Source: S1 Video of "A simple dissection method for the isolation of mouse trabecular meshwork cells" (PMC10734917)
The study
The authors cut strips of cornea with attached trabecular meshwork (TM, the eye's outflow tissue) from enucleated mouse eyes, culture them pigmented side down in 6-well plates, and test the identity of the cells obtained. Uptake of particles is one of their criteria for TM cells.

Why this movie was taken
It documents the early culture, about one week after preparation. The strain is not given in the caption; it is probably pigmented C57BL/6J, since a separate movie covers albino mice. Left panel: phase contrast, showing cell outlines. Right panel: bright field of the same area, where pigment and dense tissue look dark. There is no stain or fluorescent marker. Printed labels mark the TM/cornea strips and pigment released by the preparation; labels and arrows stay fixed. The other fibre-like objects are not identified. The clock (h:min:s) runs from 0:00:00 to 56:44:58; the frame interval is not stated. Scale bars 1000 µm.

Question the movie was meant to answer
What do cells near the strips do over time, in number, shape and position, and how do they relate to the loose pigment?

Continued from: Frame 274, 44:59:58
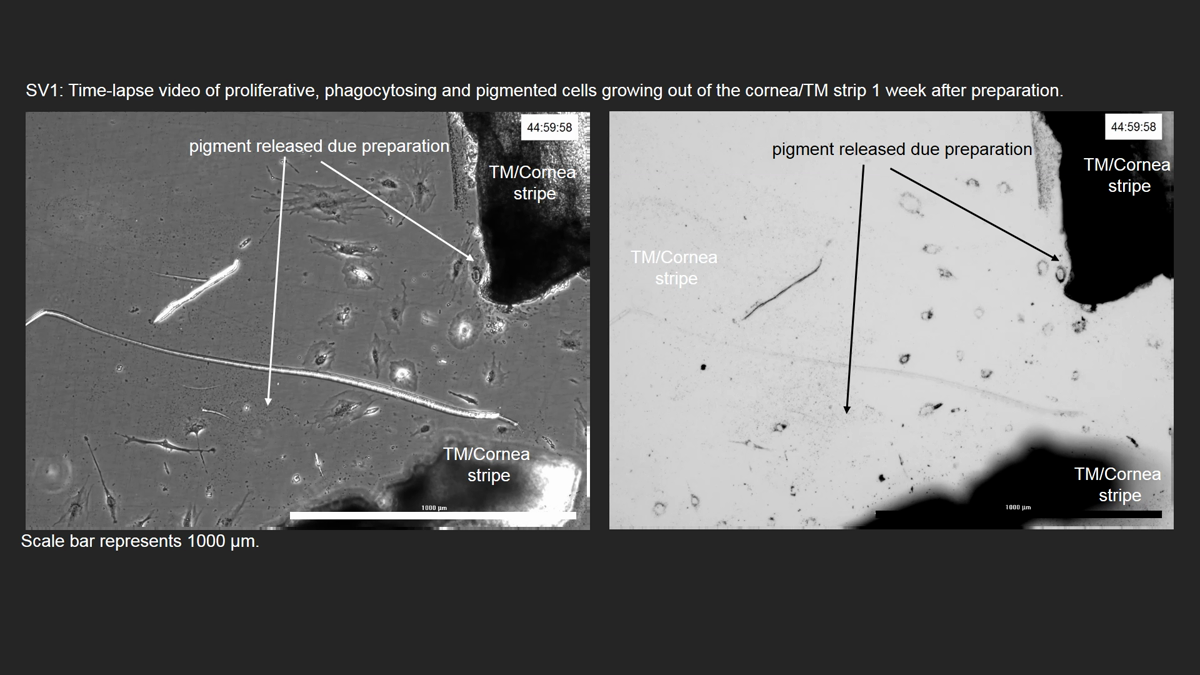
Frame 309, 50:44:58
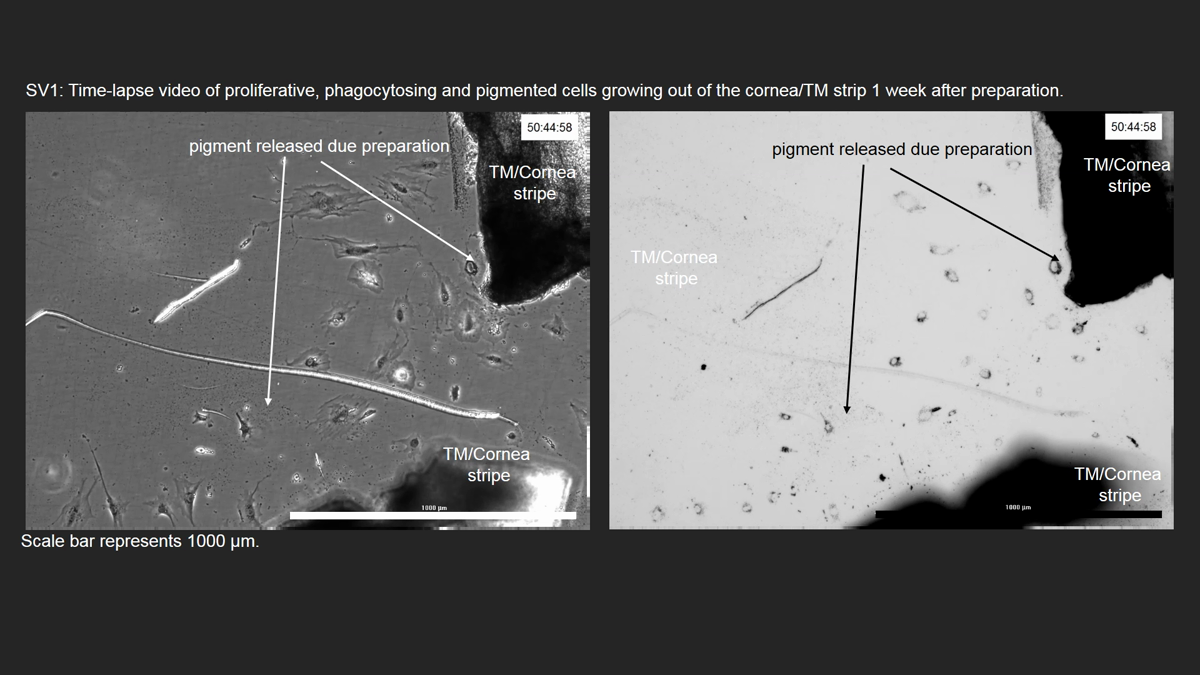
Division reaches the loose-pigment patch between the long fibre and the lower strip. A heavily pigmented cell with an open ring collapsed into a compact dark body by 48:15, pinched into two lobes at 48:45, and by 49:00 was two pigmented bodies side by side. The daughters respread and crawled apart, and stand about 155 µm apart on either side of the parent's position, each holding a substantial share of the load. Even a cell that crossed the dusted ground and carries much pigment can thus complete mitosis.

Of the paired cells on the upper strip's flank, one crawled about 110 µm down and away, mostly after 47:00, its ring moving with it; the other stayed at the edge, where little fine pigment remains.

The large cell near the upper strip and the lower daughter of the earlier division there lost much of their bright centres, further evidence of reversible thickening; the cell beside the long fibre stays bright. A spread cell beyond the lower strip's far end has just contracted into a bright body with condensed pigment, which could precede division or be a strong contraction.

Granules in the middle of the patch keep thinning as cells work through it, while uncrossed ground keeps its dust.

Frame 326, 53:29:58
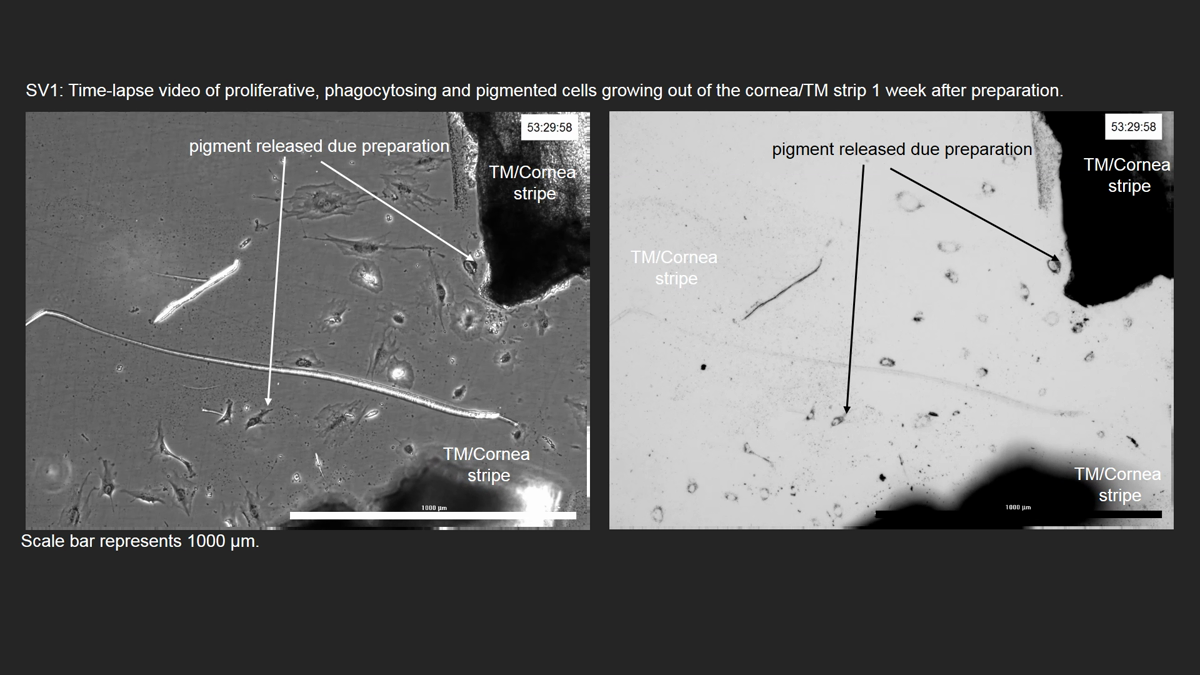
Rounding does not always end in division. The cell beyond the lower strip's far end became a phase-bright ball with its pigment in one dark mass until about 51:45, then respread from 52:15 as a single curved spindle, with no daughter. A strong contraction or an aborted mitosis could explain this. It then crawled so that it now lies roughly 110 µm farther toward the sparse area, its granules drawn out in a streak along the lengthened body.

The sisters of the recent division in the loose-pigment patch have not dispersed steadily. They drew closer, from about 155 to 100 µm, mainly because the one farther from the lower strip's peak crawled back toward the other. Chance reversal or attraction to a neighbour could explain this; neither rounded again.

The lower daughter of the division left of the upper strip is compact and phase-bright again without dividing, another turn of reversible thickening. The cell that left the upper strip's flank has stalled, and beside the long fibre a pigment ring flattened into an ellipse as its cell lengthened.

The failed clump persists. Fine granules in the middle of the patch are down to about half, and clearance remains confined to ground where cells have been.

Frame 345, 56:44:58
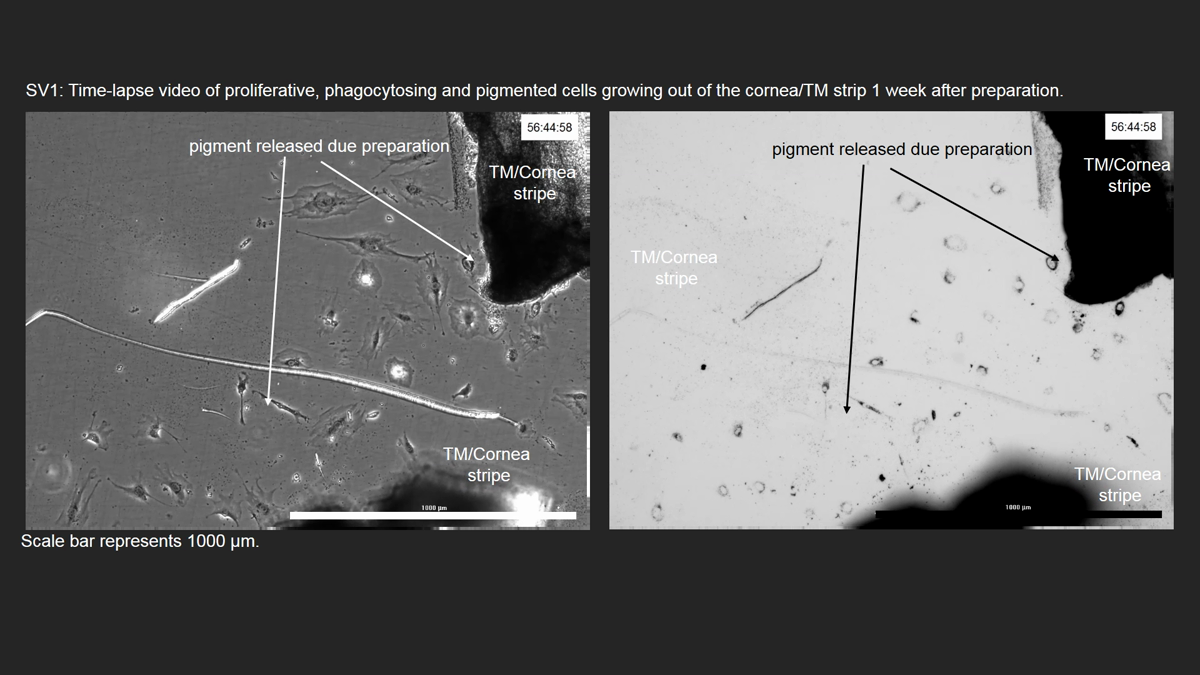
A pigmented cell again leaves the upper strip more than two days into the recording. It began to protrude from the underside near 54:30, had cleared the edge by about 55:00 with a dense pigment ring already formed, and then stalled close to the tissue. It may be new or an earlier returner, but it did not acquire this load by crossing the dish during the interval.

In the loose-pigment patch, the sisters have separated again, from roughly 100 to 160 µm. One crawled toward the long fibre and the other along the patch toward the lower strip's peak, its pigment drawn into a streak as it elongated. Their earlier approach was therefore probably a temporary reversal, not lasting attraction.

No new division is clear. About thirty cells now occupy the field, against about twenty at the start, through division and immigration. Beyond the lower strip's far end, more than nine tenths of the fine granules that once covered the crossed ground are gone, while untouched ground is as dusty as before. The movie therefore supports outgrowth, two-way traffic and proliferation of pigmented cells, and makes uptake of loose pigment likely, although enclosure of single granules stays below the resolution.

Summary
Trabecular meshwork strips act as a reservoir of cells, and the cells in the dish crawl, divide and clear loose pigment from the ground they cross. At 0:00 about twenty separate cells, many with pigment probably packed around the nucleus, lay mostly between the strips. By 7:30 small cells had appeared at the lower strip, while a gap cell crawled to the upper strip and off again; this two-way traffic continued to the end. Crawling was intermittent: one spindle cell crept until 20:15, then advanced about 110 µm in under two hours. At least five pigmented cells divided (9:15–10:30, three at 24:45–27:00, and 48:15–49:00). Another cell rounded between 8:30 and 9:15 and remained a clump, so it probably died; one rounded at 51:00 and respread undivided. Throughout, several large cells thickened and flattened reversibly, probably through actomyosin tension. Spindle cells entered beyond the lower strip from about 15:00. As they crossed that ground its fine granules thinned, falling by over 90% by 56:45, and cells followed there darkened.

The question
Largely answered. Number: about twenty cells became about thirty, through division, immigration at the field edge and some exchange with the strips. Position: cells leave and re-enter the upper strip (4:00–10:30, 35:00–39:00, 55:00) and spread into formerly empty ground. Shape: they alternate between spindle, spread, thickened and compact. Pigment travels with crawling cells and passes to daughters, so it is almost certainly intracellular. Loose granules disappeared only where cells had crawled, from about 24:00 onward, while uncrossed patches were unchanged. Two cells followed from 28:00 to 35:00 darkened two- to fivefold. One cell spread over a motionless dark clump and carried it off (22:00–28:00). Uptake is therefore likely. Enclosure of single granules was not resolved, surface sticking is not excluded, and some cells were loaded from the start.

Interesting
1. Cells sweep the dish clean of pigment, yet laden cells still divide. The clearance and its restriction to crossed ground are clear; that it is phagocytosis is probable. Cultured human meshwork cells take up melanin within a day (PMC9217947). Test by adding labelled granules with a dye that reports acidic compartments, with and without an actin inhibitor.

2. Large cells repeatedly thicken and flatten without dividing, from the first hours (bright at 0:00, relaxed by 7:30, bright again near 22:00 and 31:00, and later). This could reflect cycling contractility, relevant because meshwork tone affects outflow resistance. The cycles are clear in the cell nearer the upper strip; the one beside the long fibre dimmed near 9:00–12:00 and 25:00–29:00, then stayed bright from about 31:00. The cause is a guess. Test with a Rho-kinase inhibitor and live actin or myosin reporters.

3. The lower strip's outline recedes and blurs, mostly after 40:00, its peak by about 200 µm, while the upper strip barely changes. Its tissue may have contracted or lifted as attachments changed, possibly helped by cells pulling on it. The change is clear, but passive drift or swelling could explain it. Compare living, fixed and myosin-inhibited strips using focal stacks and beads on the tissue.

